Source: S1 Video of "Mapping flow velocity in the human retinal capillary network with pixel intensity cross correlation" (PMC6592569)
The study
The authors film the smallest retinal blood vessels of young, healthy volunteers with a flood-illuminated adaptive optics ophthalmoscope, and test a way of computing blood velocity by comparing each pixel's brightness over time with that of other pixels one frame earlier or later.

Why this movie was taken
It is the example sequence of higher image quality, used to illustrate the processing and velocity calculation. It was recorded at 2° nasal and 0.5° inferior to fixation, with 593 nm light (close to optimal for seeing red blood cells). There is no dye or label; brightness is the light returned from the retina. Top panel: raw frames. Bottom panel: the same frames after temporal filtering, in which slow and steady brightness is removed from each pixel. Acquired at 400 frames per second (2.5 ms per frame); the file has 80 frames, about 0.2 s if none are missing. No clock or scale bar is visible; analysed images had pixels of 1 µm, but the video's scale is not stated.

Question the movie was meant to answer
Where in the field is blood moving, in which direction and how fast, and how do the raw and filtered views compare?

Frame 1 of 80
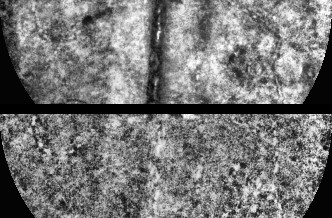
The inner retina near the fovea is fed by small arterioles that branch into capillary networks and drain through venules. Capillaries here are generally about as narrow as a red cell, so cells deform and pass in single file, separated by plasma gaps, delivering oxygen to neurons. Haemoglobin absorbs strongly at 593 nm, so blood darkens the light returning from deeper retina, including the photoreceptor layer; a passing cell dims a spot and a plasma gap lets it brighten. The experiment tests whether these fluctuations, matched between neighbouring points one frame apart, reveal flow direction and speed.

At this instant one larger vessel crosses the field as a broad, dark column of densely packed red cells, with a broken bright line along its axis that is probably light reflected from the curved vessel or blood surface. Whether it is an arteriole or a venule cannot be told here. Capillaries are scarcely visible in the raw view, where their few cells absorb little; a short dark segment to one side and a thin line on the other may be vessels. After filtering, the large vessel's steady absorption is largely gone, and small bright and dark spots line up in places, probably plasma gaps and cells inside capillaries. One frame cannot show motion, so direction and speed remain open.

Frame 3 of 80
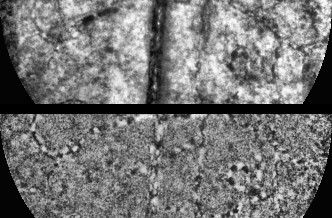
Red cells are advancing in single file through the capillaries. The clearest case is a small loop to one side of the large vessel, where a cell, a plasma gap and another cell keep their order and shift together clockwise by less than a cell's length per frame. A kept sequence moving along one path points to flow, not noise. In the thin capillary between the loop and the large vessel, a gap also seems to slide along the axis.

On the other side, alternating gaps and cells trace a curved capillary that appears to join the dark segment noted earlier. A bright plasma gap now interrupts that segment in both views, so the segment is itself perfused; one gap passing through does not tell whether the darkness is a cluster of cells or a fixed stretch of vessel. Flow direction here remains tentative.

Inside the large vessel, coarse streaks of denser and sparser blood shift along its axis in the same direction as that thin capillary, by somewhat more than a cell's length per frame, so its blood is moving faster than the capillaries'. The capillaries did not suddenly open; the background graininess fell, perhaps as the filter settled.

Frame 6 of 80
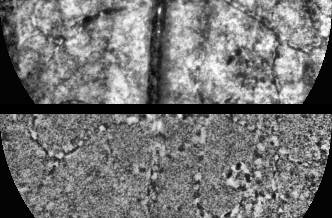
Blood runs at different speeds in neighbouring capillaries, probably because each path has its own resistance and driving pressure. In the capillary between the loop and the large vessel, an elongated plasma gap keeps its shape and slides steadily away from the level of the loop, about one cell's length per frame, which confirms the tentative motion noted earlier. In the loop, the same cells need all three frames to advance clockwise by roughly one cell's length, so flow there is about three times slower. If those cells are about 7 µm long, the loop runs near 1 mm/s.

Across the large vessel, the plasma gap inside the dark segment has moved toward that vessel in both views, giving this capillary a likely direction, while the dark segment itself keeps its place; packed cells now follow near the capillary's bend.

Beyond the loop, a forked capillary has darkened in the raw view, perhaps because more red cells fill it, though sharper focus could contribute. The streaks in the large vessel keep moving the same way at about 1.4 cell lengths per frame, faster than any capillary here.

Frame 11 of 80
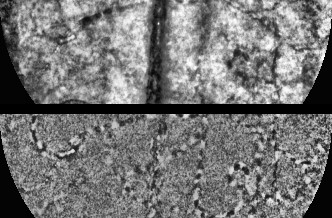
Flow through these capillaries holds steady over this 12.5 ms, probably because the interval is a tiny fraction of a heartbeat and driving pressure hardly changes. In the capillary between the loop and the large vessel, the elongated plasma gap has left the field and a second gap follows the same path, again at about one cell's length per frame. In the loop, each trackable red cell has moved clockwise almost into the place of the cell ahead. The two end frames therefore look alike although the cells have changed places, so sparse sampling would miss the flow.

In the U-shaped capillary across the large vessel, a gap creeps down the far arm toward the bend while a bright, elongated body rounds it toward the large vessel, supporting the suggested direction. The body is probably plasma, though a white cell is possible. The nearby dark segment stays in place while gaps slip through it, so it is probably a fixed stretch of vessel that absorbs strongly rather than a travelling cluster.

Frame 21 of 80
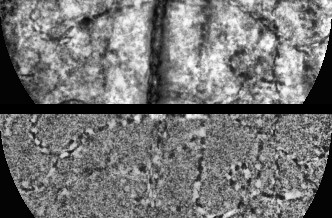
Red cells now travel as a packed train through a capillary just below the loop. From about midway through the interval, a long dark segment and the bright stretch behind it keep their order and slide together toward the large vessel, covering roughly half a cell's length per frame. That is a little faster than the loop but slower than the capillary between it and the large vessel. The raw view also darkens there. The cells probably crowd because spacing is set at upstream branches, where cells and plasma divide unevenly. The trailing bright body is probably plasma, though a white cell remains possible.

Spacing also changes in the faster capillary: separate cells give way to longer dark runs with an elongated gap behind them, so red-cell supply varies within tens of milliseconds. The loop remains filled with alternating cells and gaps.

Across the large vessel, the dark segment still holds its place while small cells and gaps line its path, supporting a fixed stretch of vessel.

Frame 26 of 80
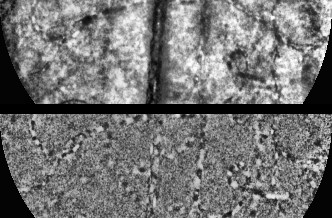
Blood is flowing steadily through these branches, and the paths now suggest how they connect. Below the loop, the packed red-cell train and the bright body behind it advance another two or three cell lengths toward the large vessel. In both views the train now meets the loop's lower edge, so this capillary probably feeds the loop. The bright body is probably plasma: in human parafoveal capillaries, white cells hold red cells up behind them (PMC3935927), whereas here the crowd is ahead.

In the faster capillary, an elongated gap keeps its shape at about one cell's length per frame, with single cells spaced behind it. Cells also line an arc from the loop region to this capillary, so the loop may supply it.

Across the large vessel, the dark round spot and the elongated segment beside it both stay fixed while gaps emerge from the spot, slowly at first, and quicken toward the large vessel. Cells seem to speed up there probably because the capillary climbs or dives steeply at the spot and then levels out: seen nearly end-on, a vessel looks darker and its cells seem to crawl. That would also explain why the spot never clears.

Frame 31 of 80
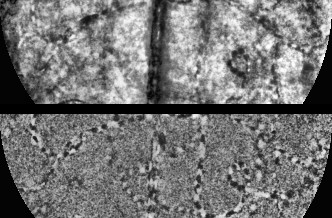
The packed red-cell train is emptying into the loop, which supports the feeder I proposed. The long dark segment below the loop disappears while the loop's lower rim darkens in the raw view. The plasma gap behind it has reached the rim at about half a cell's length per frame, followed by spaced single cells. A string of cells and gaps also lies along the arc from this meeting point toward the faster capillary, but single cells and short gaps alternate there while the feeder delivers one long run and one long gap. The arc is therefore probably not filled by the feeder directly; it may carry blood that has already been round the loop.

In the faster capillary, gaps and cells still travel about one cell's length per frame, almost twice the arc's speed, and it is not visibly narrower, so it probably has another supply. Red cells in a short side branch step away from the large vessel into this capillary, at roughly 0.6 cell per frame.

Across the large vessel, a gap with red cells behind it approaches that vessel through the fixed dark segment, which has lightened as the gap passes. The round spot persists.

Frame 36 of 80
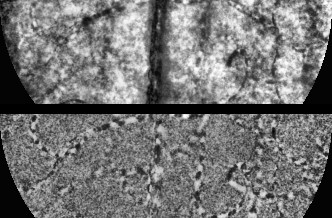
The packed red-cell train is now travelling around the loop, with the elongated plasma gap close behind it. The train leaves the lower rim, climbs the side facing the large vessel and reaches the upper rim in both views, while the gap slides in from the feeder and takes its place. Both advance clockwise at about 0.4 to 0.5 cell per frame, so this is strong evidence that the feeder supplies the loop. The train and gap stay largely intact, so spacing set upstream passes on through the loop.

In the faster capillary, another elongated gap moves away from the loop's level at about one cell's length per frame, so this flow stays steady.

Across the large vessel, a string of cells and gaps reaches toward that vessel beyond the persistent round spot. A thin dark limb also runs outward from the U-shaped bend, which is therefore a junction or a crossing. Cells in that limb creep inward toward the bend at only about a quarter of a cell per frame, so it probably brings a second, slower supply toward the same outlet.

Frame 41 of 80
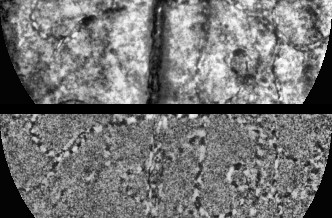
A side branch is adding blood to the faster capillary. Its red cells shift step by step away from the large vessel, at about 0.6 cell's length per frame, and reach this capillary. The branch probably does not arise from the large vessel: on the opposite side a faint row of cells lies in line with it and moves toward that vessel at about half a cell per frame, as expected if one capillary crosses over or under. The large vessel's type therefore stays open. Just below the junction, an elongated gap already moves up the capillary at about one cell's length per frame, so the branch cannot explain why this capillary outruns the loop.

In the loop, the elongated gap follows the train clockwise onto the side facing the large vessel, at nearly half a cell per frame. The train shrinks to a compact dark spot on the upper rim, and the gap shortens too. The vessel probably tilts in depth there, although the cells may be regrouping.

Across the large vessel, cells and gaps still line the U-shaped capillary. Its outer limb has faded in the raw view, but its cells still creep toward the bend.

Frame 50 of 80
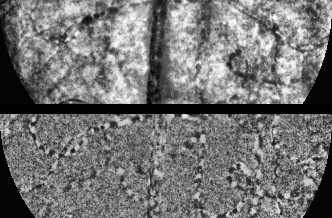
The loop keeps passing blood on in the order it receives it. The elongated plasma gap rounds the upper rim clockwise and starts down the far side in both views, at about 0.4 cell per frame. The packed train goes ahead of it, and separate red cells with short gaps now climb the side facing the large vessel. The gap looked compact at the rim and has lengthened again beyond it, which favours the tilted-vessel explanation over regrouping.

Beyond the loop, the forked capillary darkens into a continuous line in the raw view, and a dark run appears between it and the loop's lower edge. More red cells have probably entered these branches, though focus may contribute. In the arm that slants away from the fork past the loop, cells move away from the fork at roughly 0.6 to 0.7 cell per frame, and in the outer arm they also move away from it, so the fork is probably a branching point.

In the faster capillary, cells and gaps still stream past, and its side branch stays filled. Across the large vessel, a dense red-cell run has given way to evenly spaced cells, with a gap nearing that vessel, so red-cell supply varies there too while flow continues.

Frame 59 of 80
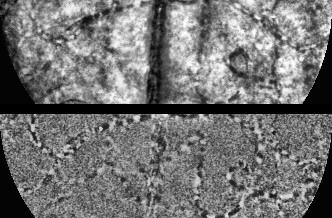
The elongated plasma gap leaves the loop and fresh blood takes its place. The gap slides down the loop's far side, is hard to see where the vessel crosses its own feeder, and by the end reappears at the start of the arc, so the arc is the loop's outlet. Meanwhile a crowded run of red cells comes in along the lower rim, and the raw view ends with an almost complete dark ring. A short plasma gap appears on the lower rim midway and climbs the side facing the large vessel at nearly half a cell's length per frame, so the speed has held. Another elongated gap, with dark cells ahead, now lies near the forked capillary and may be next in line.

In the faster capillary, a dark run with a gap behind it still moves away from the loop's level at nearly one cell per frame. Its side branch keeps delivering cells at about half a cell per frame, and the string reaches almost to the large vessel, as expected of a capillary crossing it.

Across the large vessel, an elongated gap runs up to that vessel with spaced red cells following.

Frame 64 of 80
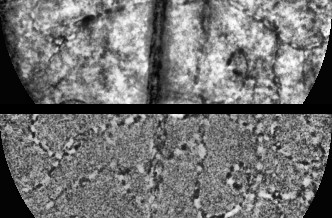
Blood that has been round the loop is now running along the arc. In the raw view a short dark run of red cells slides along the arc, away from the loop and toward the faster capillary, at roughly half a cell per frame; in the filtered view the long plasma gap that rounded the loop then fills the same stretch. Feeder, loop and arc therefore behave as one coiled capillary that crosses itself, rather than a feeder with two branches.

The loop keeps its order: the short gap climbs to the upper rim, crowded cells follow it, and a second gap reaches the lower rim and starts upward. More elongated gaps queue in the feeder.

In the faster capillary, a gap still advances about one cell per frame, and its side branch forms a string reaching nearly to the large vessel, with a cell stepping away from it.

Across the large vessel, the elongated gap does not end there: it appears on the near side and slides on toward the far end of the faster capillary at about 0.6 cell per frame, so this capillary too crosses the large vessel. Cells in the U's outer limb keep creeping toward the bend. The forked capillary darkens again in the raw view; focus may contribute.

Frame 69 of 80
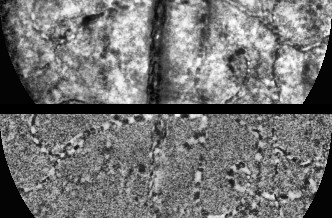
Red cells from two sources are being interleaved in the faster capillary. An elongated plasma gap passes the side-branch junction, and a short cluster of red cells from that branch, stepping away from the large vessel, draws in right behind it. A second gap approaches from below. Both gaps cover a little under one cell's length per frame, so speed barely changes across the junction although blood is added. The vessel probably widens a little to take it, though any widening is too small to see here; the broad raw shadow there also extends well below the junction, so it is probably another, out-of-focus vessel.

The coil keeps its sequence. Along the arc, the long gap slides toward the faster capillary and a dark red-cell run follows it. In the loop, one gap rounds the upper rim, crowded cells climb behind, and another gap arrives below, still near half a cell per frame.

Across the large vessel, evenly spaced cells keep moving toward it, and the long gap that crossed it reaches the far end of the faster capillary. The two streams meet there, so blood appears to be collecting at that edge of the field.

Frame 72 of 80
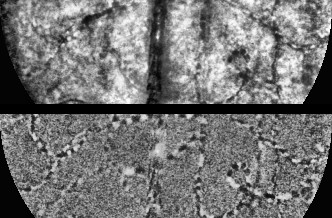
Blood from the coil is entering the faster capillary. A red-cell run, followed by the long plasma gap, passes along the arc and turns up into the faster capillary's base. Cells there travel nearly twice as fast as in the arc and are more numerous, and the long gap is broken up as it enters, so another capillary probably joins at the base, near or beyond the edge of the field. Where the coil crosses itself, the raw view darkens as red cells crowd in. In the loop, the gap ahead of them climbs clockwise at nearly half a cell per frame, while separate cells cross the upper rim.

Farther up the faster capillary, an elongated gap still moves about one cell per frame without changing shape. Its side branch delivers spaced cells at roughly 0.6 cell per frame from beside the large vessel.

Across the large vessel, the U's outer limb darkens, with its cells still moving inward toward the bend at about 0.3 cell per frame, so it is an inflow. The dark spot nearer the large vessel holds still while cells beyond it start slowly and quicken, which again fits a vessel seen nearly end-on.

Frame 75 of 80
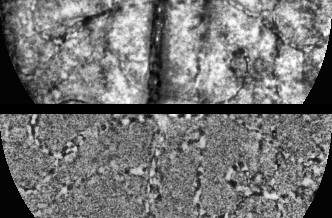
The large vessel shows its flow most clearly now. In the filtered view a broad bright patch on it shifts steadily in the same direction as the faster capillary's flow, by about 1.4 cell lengths per frame, the same as the fainter streaks before it. It is probably a region with fewer red cells, though a shifting reflection is possible.

The coiled route also shows directly. In the raw view a thin line now runs down the loop's far side into the arc, and feeder, loop and arc all run near half a cell per frame, as expected of one continuous capillary. An elongated gap and the red cell behind it keep climbing clockwise at that speed.

In the faster capillary, a gap climbs behind a red-cell run while an earlier gap passes the side-branch junction, both near one cell per frame.

Across the large vessel, a long gap with a cell behind approaches it along the capillary that lies in line with the side branch, at about half a cell per frame. The side branch opposite flows away at a similar speed, so this capillary very probably crosses over or under the large vessel and feeds the faster one.

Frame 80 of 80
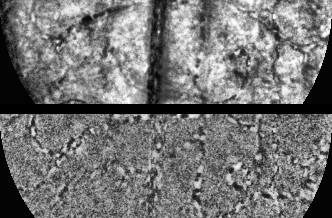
The capillary below the loop continues to behave as one coil. In the raw view, the dark red-cell run linking the loop's far side to the arc empties progressively. Its trailing end slides along the arc toward the faster capillary at about half a cell per frame, with a plasma gap behind it in the filtered view. In the loop, a gap and the red cell behind it climb clockwise to the upper rim at a similar speed.

Beyond the loop, two thin capillaries cross over or under the feeder without sharing its pattern. Both run in the same direction as the faster capillary, at about 0.6 and 0.7 cell per frame, so they are somewhat slower than it. Evenly spaced cells can look as if they jump or reverse at this frame rate, so the fainter of the two is less certain.

In the faster capillary, a gap from its base still climbs at nearly one cell per frame. The large vessel's streaks fade but still drift the same way, faster than any capillary; nothing here shows whether it is an arteriole or a venule.

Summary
Retinal capillaries carry deformable red cells in single file, delivering oxygen to neurons. Haemoglobin absorbs at 593 nm, so passing cells darken a vessel and plasma gaps brighten it. Over about 0.2 s, flow continued in every capillary that could be followed, at speeds that differed between paths but changed little within each. A packed red-cell train with a plasma gap behind it approached the small loop by 50 ms, emptied into it by about 75 ms and climbed its side facing the large vessel by 87.5 ms. The gap passed the upper rim by 122.5 ms, entered the arc by 145 ms and reached the faster capillary's base by about 177 ms, so feeder, loop and arc are one coiled capillary that crosses itself. The arc is slower than the faster capillary, which must have another supply near its base. A side branch adds more cells. Across the large vessel, a U-shaped capillary and a slower limb both flowed toward that vessel; their shared outlet crossed it, and an elongated gap made that crossing between about 140 and 150 ms.

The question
The movie answers it largely. Assuming 7 µm cells, the loop runs clockwise at about 1 mm/s and its feeder and arc at about 1.5 mm/s. The faster capillary flows away from the loop's level at about 2.4 mm/s, and its side branch flows away from the large vessel at about 1.6 mm/s. The U-shaped capillary runs at about 1.1 mm/s, and the capillary crossing the large vessel at about 1.6 mm/s. Streaks in the large vessel move in the same direction as the faster capillary at about 3.8 mm/s throughout. Both upper arms of the forked capillary flow away from the fork, and two thin capillaries beyond the loop run parallel to the faster one at about 1.7 and 2 mm/s. Filtering reveals single cells and gaps, whereas the raw view keeps static anatomy and dense runs. Without a scale, speeds are approximate, and even spacing can mislead at this frame rate (PMC10575526), so the faintest capillaries stay uncertain. The large vessel's type is unknown.

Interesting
First, red-cell spacing changed within tens of milliseconds while speed barely did: the loop received packed cells, a long gap, then crowded cells. Upstream branches may divide cells and plasma unevenly, making oxygen supply intermittent. I am confident of the pattern, less of its cause. Tracking cell flux and spacing on both sides of an upstream fork, over several heartbeats, would test this.

Second, the coil carries the same sequence of cells and gaps from feeder to arc about 80 ms later, which a split feeder would not do. It probably tilts in depth, since gaps shorten and slow at its upper rim and lengthen beyond it. A fixed dark spot across the large vessel, where cells start slowly and then quicken, is probably a capillary seen nearly end-on. I am confident of the route, moderately of the tilt. Focusing through depth, or OCT angiography, would test it.

Third, capillaries cross the large vessel rather than joining it. One outlet keeps its pattern of cells across the vessel, and the side branch probably continues a capillary on the opposite side. Both end at the faster capillary, so blood seems to collect at that edge of the field. My confidence is high for the first crossing and moderate for the second. Following that edge downstream would show whether it leads to a venule.

